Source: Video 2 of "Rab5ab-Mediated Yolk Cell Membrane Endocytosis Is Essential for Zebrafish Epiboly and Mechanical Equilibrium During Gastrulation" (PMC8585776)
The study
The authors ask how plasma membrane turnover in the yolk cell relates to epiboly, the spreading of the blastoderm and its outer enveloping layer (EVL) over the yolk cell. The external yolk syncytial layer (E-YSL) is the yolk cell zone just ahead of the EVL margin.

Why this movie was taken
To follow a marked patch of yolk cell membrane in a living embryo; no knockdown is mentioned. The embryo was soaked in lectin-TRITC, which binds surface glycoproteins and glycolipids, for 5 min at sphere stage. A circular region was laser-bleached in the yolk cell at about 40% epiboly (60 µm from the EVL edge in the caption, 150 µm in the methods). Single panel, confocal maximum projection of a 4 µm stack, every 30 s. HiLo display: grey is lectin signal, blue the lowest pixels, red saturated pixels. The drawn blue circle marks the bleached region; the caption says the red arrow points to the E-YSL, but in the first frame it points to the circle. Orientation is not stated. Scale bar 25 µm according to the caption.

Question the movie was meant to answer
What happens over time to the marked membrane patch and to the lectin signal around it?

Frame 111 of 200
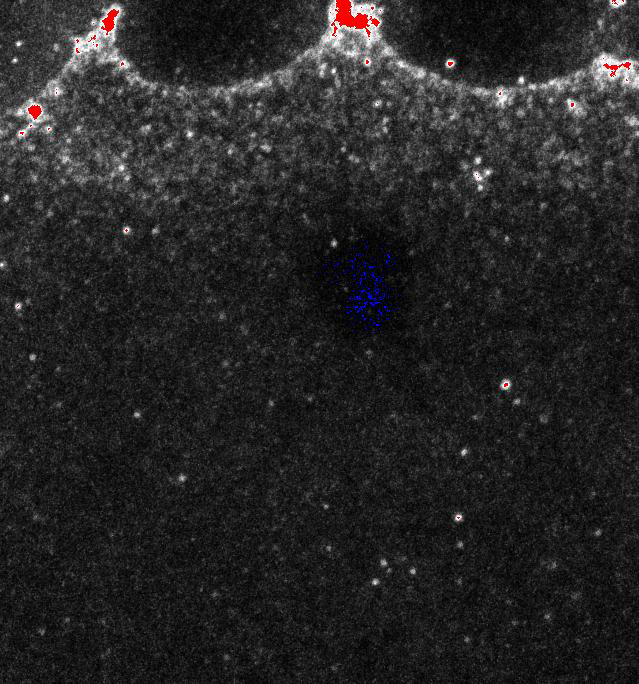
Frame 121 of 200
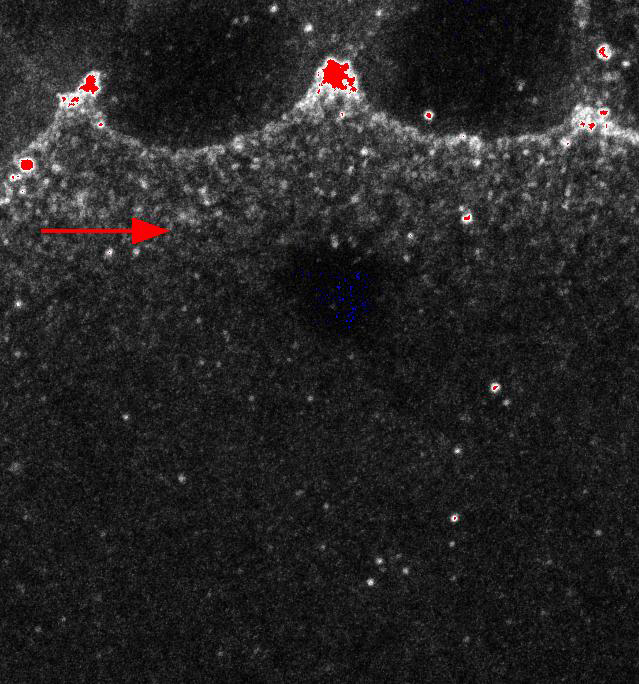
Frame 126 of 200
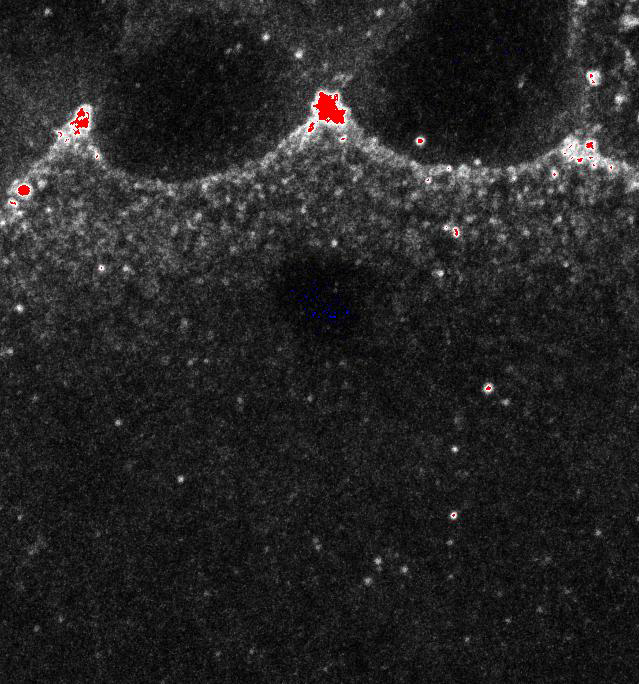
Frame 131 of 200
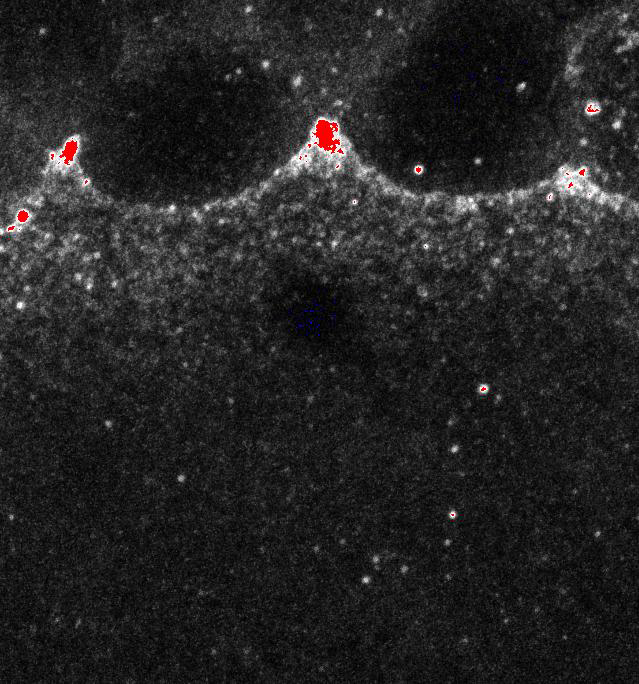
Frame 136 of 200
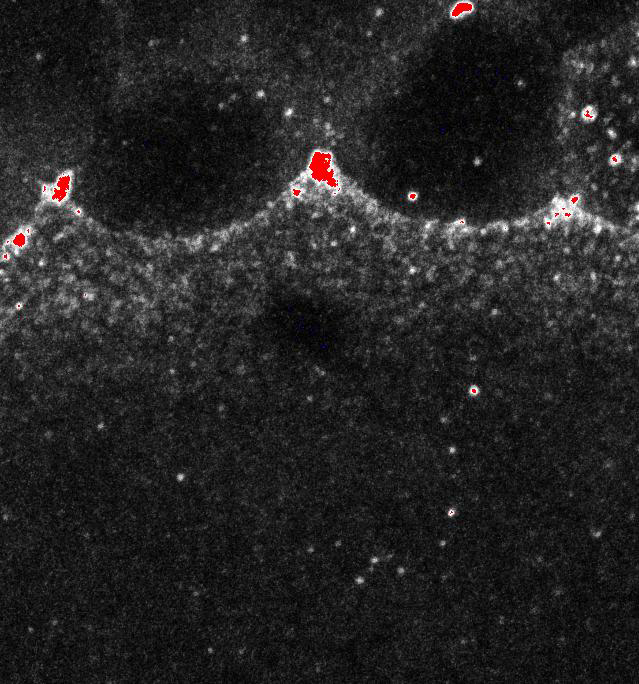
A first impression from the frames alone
E-YSL lectin signal falls short of what surface compression predicts near the EVL. Seen: the velocity gradient keeps shortening the surface, yet the band stays about as wide and its signal does not keep rising toward the EVL edge. My earlier estimate was a two- to threefold rise that matches compression in the outer band, but less than threefold near the EVL, where steady compression would predict six- to eightfold. Inference: label leaves the imaged slab in the inner E-YSL, by endocytosis to depth or by folds extending out of the slab. This bears more directly on membrane removal than the patch's disappearance, because bleached vesicles are invisible.

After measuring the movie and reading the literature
Yolk surface label disappears near the advancing edge
In one zebrafish embryo, dye on the yolk cell surface concentrates as that surface is squeezed ahead of the advancing cell sheet, but close to the sheet's edge much less dye is seen than squeezing predicts and it does not build up over time, so dye must be leaving the thin imaged layer there by a route this movie cannot show.

What could not be tested comes first: no deep summed stack, second lectin budget or blocked-endocytosis lectin budget exists in the files. That label disappears from view is measured in one embryo; how it disappears is not.

As the enveloping layer advances, it must dispose of the yolk surface in its path. I traced its margin and measured how fast lectin texture moves at each distance ahead. Far yolk is nearly still; near the margin the texture is carried along. That gradient compresses the surface. If no label is lost, brightness times closing speed should stay constant. Pooled, it roughly does so out to about 112 px (27 um): signal is 1.67 against 1.7 predicted at 128 px. Nearer, it falls behind: 2.8 against 5.0 at 64 px, 3.2 against 7.1 at 48 px. Split into 11 overlapping windows, flux at 112 px stays within 20% of the outer value in 9, and falls below 0.8 of it in 10 at 64 px and in 9 at 48 px. A synthetic control recovered imposed gradients, but one window gave an impossible near-edge speed. The first reader's observation holds, except that the band narrows.

The profile alone cannot establish loss. These are maximum projections, which count stacked membrane once; seven simulated layers spread over 3 um read as only 3.7-fold. The stronger argument is time. The strip received about 8,100 units against an initial 5,800, yet changed x0.88 rather than x2.4. None of the 11 windows accumulated label as retention requires; one rose slightly, by 13%. Bleaching, saturation, sideways spreading and a single display curve are inadequate. Label therefore probably leaves the 4 um slab.

The route is inference. In Movie 1, with a 20 um stack, punctate signal ahead of the margin rises 2.6-fold over frames 15-29, favouring internalisation, but then falls. Dextran signal grows in the control and not in the rab5ab knockdown, and Fig. 2A shows fewer lectin spots after knockdown. The bleached patch loses contrast as this zone begins, suggesting mobile label. Folds deeper than the slab remain possible.

The source paper already concludes that this membrane is endocytosed ahead of the EVL and shows the patch shrinking. A Camsap2a study extends the macropinocytosis account with vesicle counts. What remains new is a local accounting, in one embryo, in which label is first concentrated and then lost from view. Summed deep stacks with a rab5ab comparison would decide.

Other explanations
1. Maximum projection hides stacked membrane (contributes: ~60%; sole cause: ~10%). The movie is a maximum of about five slices, not a sum. Simulated: 7 layers spread over 3 um read as 3.7-3.8x, 5 as 2.8-2.9x, 12 as about 6x, close to the observed 3.2x at 7x and 2.8x at 5x. Against sole cause: continuing retention should still raise the signal, and none of 11 windows rose as required.
2. Folds growing deeper than the slab (~25%). The paper calls the E-YSL highly convoluted. Movie 1's label looks punctate rather than sheet-like, but nothing here excludes it.
3. Velocity error near the margin (~10% as main cause). Synthetic control good, yet one window gives an unphysical negative speed at d=48 and window values scatter widely. The time budget uses speed only at d=112.
4. Saturation or display curve (<10%). Few saturated pixels at d=30-60; the display power needed would have to rise from about 1.2 at d=112 to 2.1 at d=32 (my arithmetic), so no single gamma works.
5. Photobleaching (<5%). Far yolk lost about 16%.
6. Lateral spreading (<5%). The sideways velocity gradient is small and converging.
7. Label passing beneath the EVL (~15% contribution). Some puncta trail behind the edge in Movie 1; EVL hides this in the main movie.
8. The bleached patch darkening the strip (<5%). It crosses columns near x=230-370 only; windows away from it behave the same way.

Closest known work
Nearest opened: PMC8585776 (source). Same embryo and same conclusion that membrane is removed in the E-YSL; it measures patch area and vesicles. New here: only the local accounting, i.e. label first concentrates about as compression predicts and is lost from view nearer the edge, in one embryo.
PMC12912265 (opened in part): Camsap2a and Rab5ab-dependent macropinocytosis with ruffles in the zebrafish E-YSL; same process, measured by dextran puncta counts in the passages read; no local label balance there.
PMC5210093 (Hernandez-Vega 2017, convoluted E-YSL): tried, not in the open collection.
Betchaku and Trinkaus 1986 and Cheng, Miller and Webb 2004/2023: seen only as citations; they may contain surface-area accounting and were not checked.
PMC12185762 and PMC3753550: search openings only; membrane removal during apical surface reduction in other tissues.

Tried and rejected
A single display gamma, photobleaching, lateral spreading, saturation at d=30-60, the black-level choice (0, 4.5, 6.5) and the bleached patch were checked and do not account for the gap. Reading the profile mismatch alone as proof of loss was rejected, because maximum projection of stacked folds could produce most of it. Patch height as a second compression gauge is only qualitative: fits become unstable after about frame 155. Movie 1 could not give a compression ratio, because ahead of the band its signal is close to the display floor and the yolk curves away from the stack; its frames after 33 are frozen. Movie 3 totals are identical for frames 1/4 and 16/19, consistent with held frames at both ends. PMC5210158 was a mistaken lookup of an unrelated paper.

